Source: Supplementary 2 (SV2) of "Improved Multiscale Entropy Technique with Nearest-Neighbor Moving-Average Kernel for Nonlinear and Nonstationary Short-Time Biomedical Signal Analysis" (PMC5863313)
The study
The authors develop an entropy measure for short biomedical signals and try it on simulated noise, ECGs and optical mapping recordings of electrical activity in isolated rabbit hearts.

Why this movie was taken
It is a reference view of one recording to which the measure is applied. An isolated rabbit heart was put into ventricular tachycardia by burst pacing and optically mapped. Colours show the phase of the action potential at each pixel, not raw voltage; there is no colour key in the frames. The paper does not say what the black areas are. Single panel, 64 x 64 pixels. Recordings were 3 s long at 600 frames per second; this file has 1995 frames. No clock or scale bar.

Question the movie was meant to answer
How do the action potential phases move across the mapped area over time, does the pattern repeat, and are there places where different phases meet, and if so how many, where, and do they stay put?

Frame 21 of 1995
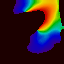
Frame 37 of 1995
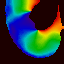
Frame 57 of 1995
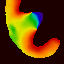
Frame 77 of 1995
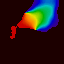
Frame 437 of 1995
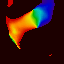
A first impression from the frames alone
Possible extra, short-lived phase singularities at the ends of the rim strip, with the left end shifting toward the fusion site. Seen: at 399 a thin rim strip runs ahead of the muscle inside it, and at its left end the displayed stages, from earliest to latest, converge next to dark tissue. At 456 a crescent is excited apart from the main wave. At 627 the left convergence lies farther up the lower-left margin, toward the fusion site, about three laps after 399. The two frames differ by a few frames in lap timing, which could explain part of the shift. Known: a short line of steep phase change can end in two singularities of opposite sense. Inference: the muscle may briefly hold a second pair, or a line of slow conduction or block, along the rim. A complete surround is missing at the margin.

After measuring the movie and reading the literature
Extra rotor-like point hugs the heart's edge
In one movie of a racing rabbit heart, an extra point where the stages of the beat meet creeps along the lower-left edge for about four beats, within three pixels of the edge, so it is more likely a flaw of the edge signal than a new spinning wave, though the cause was not tested.

What cannot be tested comes first. The files hold phase colours with 45% of each cycle shown dark, so there is no raw phase, amplitude or outline movement. Winding was computed after filling the dark part, and none of 65 positive plaquettes is fully visible. The one contamination model I could run put the point about 46 degrees from where it is. The cause below is therefore inference.

What is seen: besides the two main rotors, a +1 point sits on the lower-left rim in 52 of 72 kept frames from 381 to 665, and in 47-52 whichever visible fraction is assumed. At matched lap times it moves from (y46,x18) to (39,12), about 9 pixels in three laps, so the shift the reader saw is not a timing illusion. The rest of the claim fails. The right end is a smooth gradient with one charged plaquette, and opposite charge appears in only 16 of 72 frames, as brief doublets. This is one point at the margin, not a lasting second pair.

It is probably not a new wave. Of 65 positive plaquettes, 63 lie within 2.2 pixels of the edge. A 4x4 loop fits around only 12, and 8 of those wind. During the episode 16-30 of 43 edge pixels in the lower-left sector show three or fewer of five beats, depending on the onset criterion, against 1-10 of 44 at 2-4 pixels and 0 of 86 deeper. The deeper muscle never misses, and its lap stays 73-75.5 frames. The rim's lead fades by 5-6 pixels.

The other recording, one of one, has a leading bottom rim that waxes and wanes slowly, but no drifting point. The slow rhythms agree only loosely: 1.59 and 1.32 Hz at the bottom rim, with a stronger 0.51 Hz component here. The paper's entropy maps, Figures 7b and 8b, are raised along the rim in both.

I favour weak edge pixels mixing action potentials with movement or stray light (about 70%). Local block in a thin margin (15%) and a wave from the hidden side (12%) stay open. The orderly drift, the absence of the point from SV1, and rim phase being less uniform than the interior do not fit the favoured account neatly.

The source passages report two pivots and some meander only. False singularities at phase defects, boundaries included, are known (PMC13705599). What is left is one described case in one recording. The raw fluorescence for frames 340-720 would settle it.

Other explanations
1. Real local block or slow conduction in a thin margin (about 15%). FOR: orderly drift, net sign positive in 46 of 72 frames and never negative, lost beats at the edge in this episode but not in frames 1000-1380 of the same movie. AGAINST: confined to about 1-4 px along the mask; 86 of 86 deeper pixels keep every beat.
2. Real wave wrapping from the unseen apex or back, meeting the visible wave at the rim (about 12%). FOR: the bottom strip leads smoothly by 0.2-0.26 cycle without pixels at 3 or fewer beats (0/174), and SV1 has a similar weaker lead. AGAINST: slow rim-only modulation and decay of the lead within 5-6 px, which hints at mixing but does not exclude this.
3. Real second rotor pair (about 2%). A -1 is seen in 16 of 72 frames, only as brief close doublets; a partner out of view cannot be excluded.
4. Pure decoding or filling error (about 1%). AGAINST: colours converge in undecoded frames; result stable at five visible fractions. FOR: 0 of 65 plaquettes fully visible.

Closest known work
PMC13705599 (opened in passages) is nearest: plain plaquette winding gives false singularities at phase defects, among which it lists boundaries, and the loop should enclose the whole defect. Same: a plaquette singularity on an ill-defined margin. Differs: simulation, rat VF and clinical data, mainly functional block. Left as new: only the descriptive detail that such a point drifts about 9 px along an edge over three laps, in one recording.
PMC10952556 (opened in passages): minimal motion causes severe optical artefact. No edge singularity in the passages read.
PMC6224482 (opened in passages): artefact arises when a pixel loses its tissue; tracking errors grow near image boundaries. Differs: concerns tracking.
PMC7264405 (opened in passages): more singularities in contracting than uncoupled rabbit hearts in VF. Not an edge effect.

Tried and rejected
Uniform rim signal anchored on the bottom edge: direction loosely right (r=0.65, 18 frames) but place wrong by about 46 degrees; rejected. Rim phase more uniform than interior: came out the other way, 0.72 against 0.91. Rim lead following core meander: r from -0.55 to 0.35 here, -0.56 and 0.73 in SV1, so a link in SV1 is not excluded. Common rigid shift of both cores: not seen (lower core about 0.2 px SD, upper 1-2 px), though cores are not tissue landmarks. My first statement that all loss lies within 2 px and that edge pixels 'typically show 3 beats' was too strong and is replaced by the counts in a check. SV1 beat counts of 4 against 5 also occur in deep pixels (30 of 79 at 150-530; 24 of 79 at 1000-1380), so 4 can be a window-end effect and only 3 or fewer is read as loss; SV1 has 1-4 of 37 such edge pixels at 150-530 and 0 in two other windows.

